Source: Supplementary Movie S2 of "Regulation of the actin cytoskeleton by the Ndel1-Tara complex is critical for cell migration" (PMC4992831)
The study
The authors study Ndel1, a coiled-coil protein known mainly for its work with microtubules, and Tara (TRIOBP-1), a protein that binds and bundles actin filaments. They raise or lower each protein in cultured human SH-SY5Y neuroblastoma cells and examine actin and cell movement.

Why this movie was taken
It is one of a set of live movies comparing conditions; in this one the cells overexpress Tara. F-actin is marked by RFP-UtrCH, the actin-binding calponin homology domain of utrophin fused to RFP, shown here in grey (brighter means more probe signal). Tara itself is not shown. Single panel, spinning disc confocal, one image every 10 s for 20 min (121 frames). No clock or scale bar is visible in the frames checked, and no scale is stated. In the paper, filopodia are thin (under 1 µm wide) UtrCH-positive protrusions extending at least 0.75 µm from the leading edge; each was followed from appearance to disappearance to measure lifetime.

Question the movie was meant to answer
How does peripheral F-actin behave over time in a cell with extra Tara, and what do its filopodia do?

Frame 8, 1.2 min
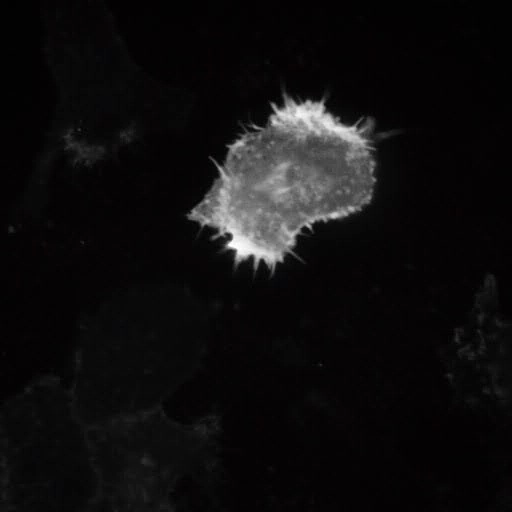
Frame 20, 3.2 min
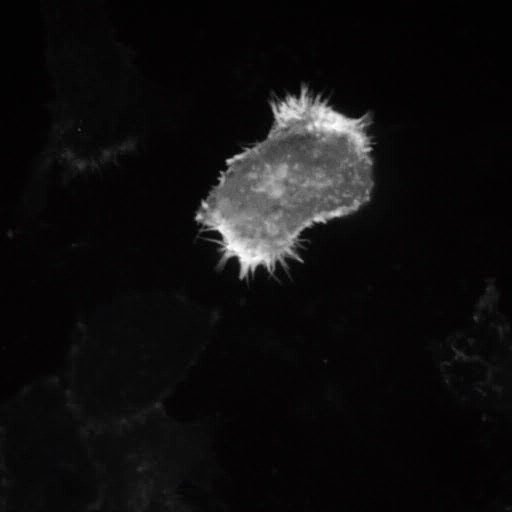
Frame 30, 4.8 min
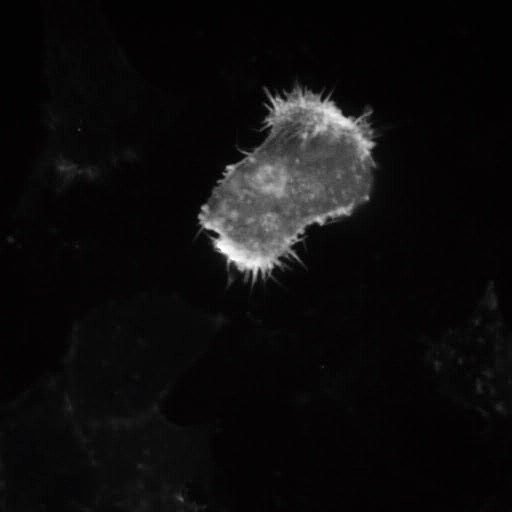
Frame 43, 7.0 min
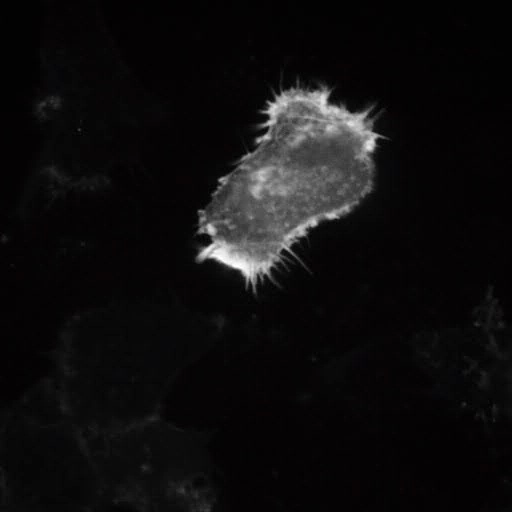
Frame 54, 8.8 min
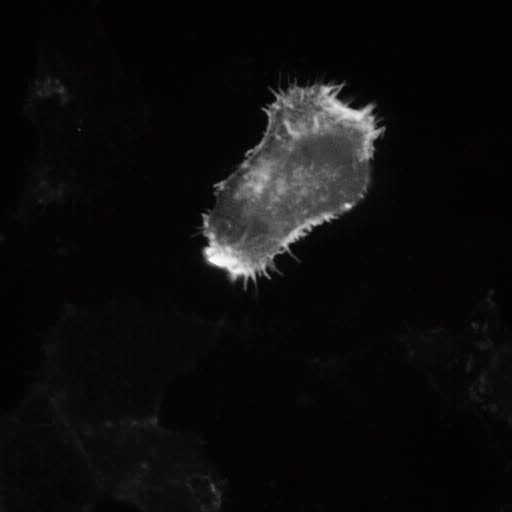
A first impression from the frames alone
One corner switches repeatedly between compact F-actin and spikes before its dense F-actin is lost. Seen: a compact patch (about 1.0-1.2 min) gives way to splayed filopodia (3.2 min), a smooth dense band (4.0-4.5 min), a stout projection and flap (5.7-7.0 min), a patch (8.0-8.8 min), converging spikes (9.7-11.2 min), then little dense signal by 13.5 min. My notes found the dense area nearly constant through the early switches. Inference: a local filament pool may be recycled between network and bundles until disassembly wins. A stabiliser such as Tara could favour reuse, but it is unseen here.

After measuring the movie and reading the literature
A spiky, actin-rich corner later goes quiet
One end of a single crawling cell kept a dense actin fringe together with actin spikes for about nine minutes and then lost the fringe; the film does not show a fixed actin store switching between the two forms.

What decides between reuse and new assembly, marked actin filaments, is absent from this movie. So are a z-stack and any view of Tara. The following concerns one corner of one cell.

The lower end carries a dense F-actin fringe from which filopodia project. Over about nine minutes it appears as a patch, a splayed array, a band, a swinging rod and a patch again, then shows a few converging and kinked spikes; by 13.5 min little dense signal remains. The first reader's frame descriptions are sound.

The claim of switching is weaker. In all 51 frames from 4 to 54 the dense fringe is present, and in 17 of 17 sampled frames spikes are present with it. In the tightest window spikes do come and go, but over a persisting fringe. Some results lean the other way: detrended correlations are weakly negative, reaching -0.4 at the upper pole, although most corner values are within what time-shifted data give. By edge sector they are near zero in the five movies where the analysis worked.

A constant pool is not established. Normalised to the cell's own median, excess signal nearly triples before the loss; raw areas and totals are steadier. One plane with pixels near the display ceiling cannot settle it.

The best reading is an ordinary ruffling fringe with embedded filopodia. One blurred rod swings and merges into the patch, and corner edges are slightly soft. But softness does not track the dense signal, so ruffling remains inferred.

The later loss is seen: lower excess falls tenfold from frame 53 to 81, with a whole-cell decline near 5%. Upper excess more than doubles by frame 73 and the upper end moves out. A handover of activity is tempting but untested: the upper gain is temporary, the summed excess is not conserved by frame 81, and the lower end does not steadily withdraw along the long axis.

Coexisting patches and spikes appear in 3 of 3 other movies viewed closely, including control. Nothing points to Tara, though rates were not compared.

The paper measures filopodial length, lifetime and number; Fig. S5A, tied to this movie, does not plot the behaviour. The nearest opened paper, PMC2910478, already describes interconvertible filopodia and lamellipodial bundles; adhesion-linked cycles and in vitro network-to-bundle conversion complete the background. What is left as new is only the cell and condition, so the score is low.

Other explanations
1. A local filament pool recycled between network and bundles, as the main cause (about 15%). For: successive shapes at one corner, weak inverse correlations including the upper pole, steady raw measures. Against: the dense fringe persists through spike phases and grows after normalisation. The decisive test, following marked filaments, is not possible here; 10 s UtrCH images cannot separate reuse from new assembly.
2. Focus, thickness or display effect as the sole cause of the patch phases (about 10%; it may contribute more often). For: blurred rod, slightly soft corner, bright pixels near the ceiling, falling cell median. Against: nearby filopodia stay sharp. Not excludable without z-stacks.
3. Bleaching as the cause of the loss (under 3%). Against: about 5% whole-cell fall while lower excess falls tenfold.
4. Tara-specific behaviour (under 5%). Against: coexisting patches and spikes in control and Ndel1-raised cells (2 of 2 such movies viewed closely). Not quantitatively tested: conversion rates were not compared and there is one cell per condition.

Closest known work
PMC2910478 (opened in passages) is the nearest. Same: filopodia, microspikes and retraction fibres described as interconvertible; filopodia projecting from, moving along and merging into an advancing or retracting lamellipodium. Differs: it follows bundle proteins and myosin II rather than a Tara-raised SH-SY5Y cell. Left as new: only the cell and condition; no new mechanism.
PMC4167701 (opened in passages): cycles of lamellipodial protrusion and retraction around filopodia, filopodia recycled into the lamellum. Differs: fibroblasts, adhesions.
PMC2538570 (opened in passages): network-to-bundle transition in vitro. Differs: purified proteins, no repeated reversal in the passages read.
PMC7663296 (opened in passages): TRIOBP review; the passages found do not describe this.
PMC4766498 and PMC7380942 (abstracts only): Rho GTPases in protrusion and retraction; background only.

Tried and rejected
A fixed left-corner window was replaced by a whole-pole window because the dense region drifts left (x 250 to about 230), inflating growth; its correlations are still reported. The left-spike peak near 18.8-19.7 min is probably a segmentation fault, as opening drops the narrow tip. Sector analysis in Tara+Ndel1 failed because of its bright centre, and isolated spike jumps in knockdown look like segmentation faults too. The first draft said the lower edge then retreats; that is withdrawn as stated, because only its y extent falls and not its long-axis position. Searches by recalled title did not return the papers sought, so they are not used.

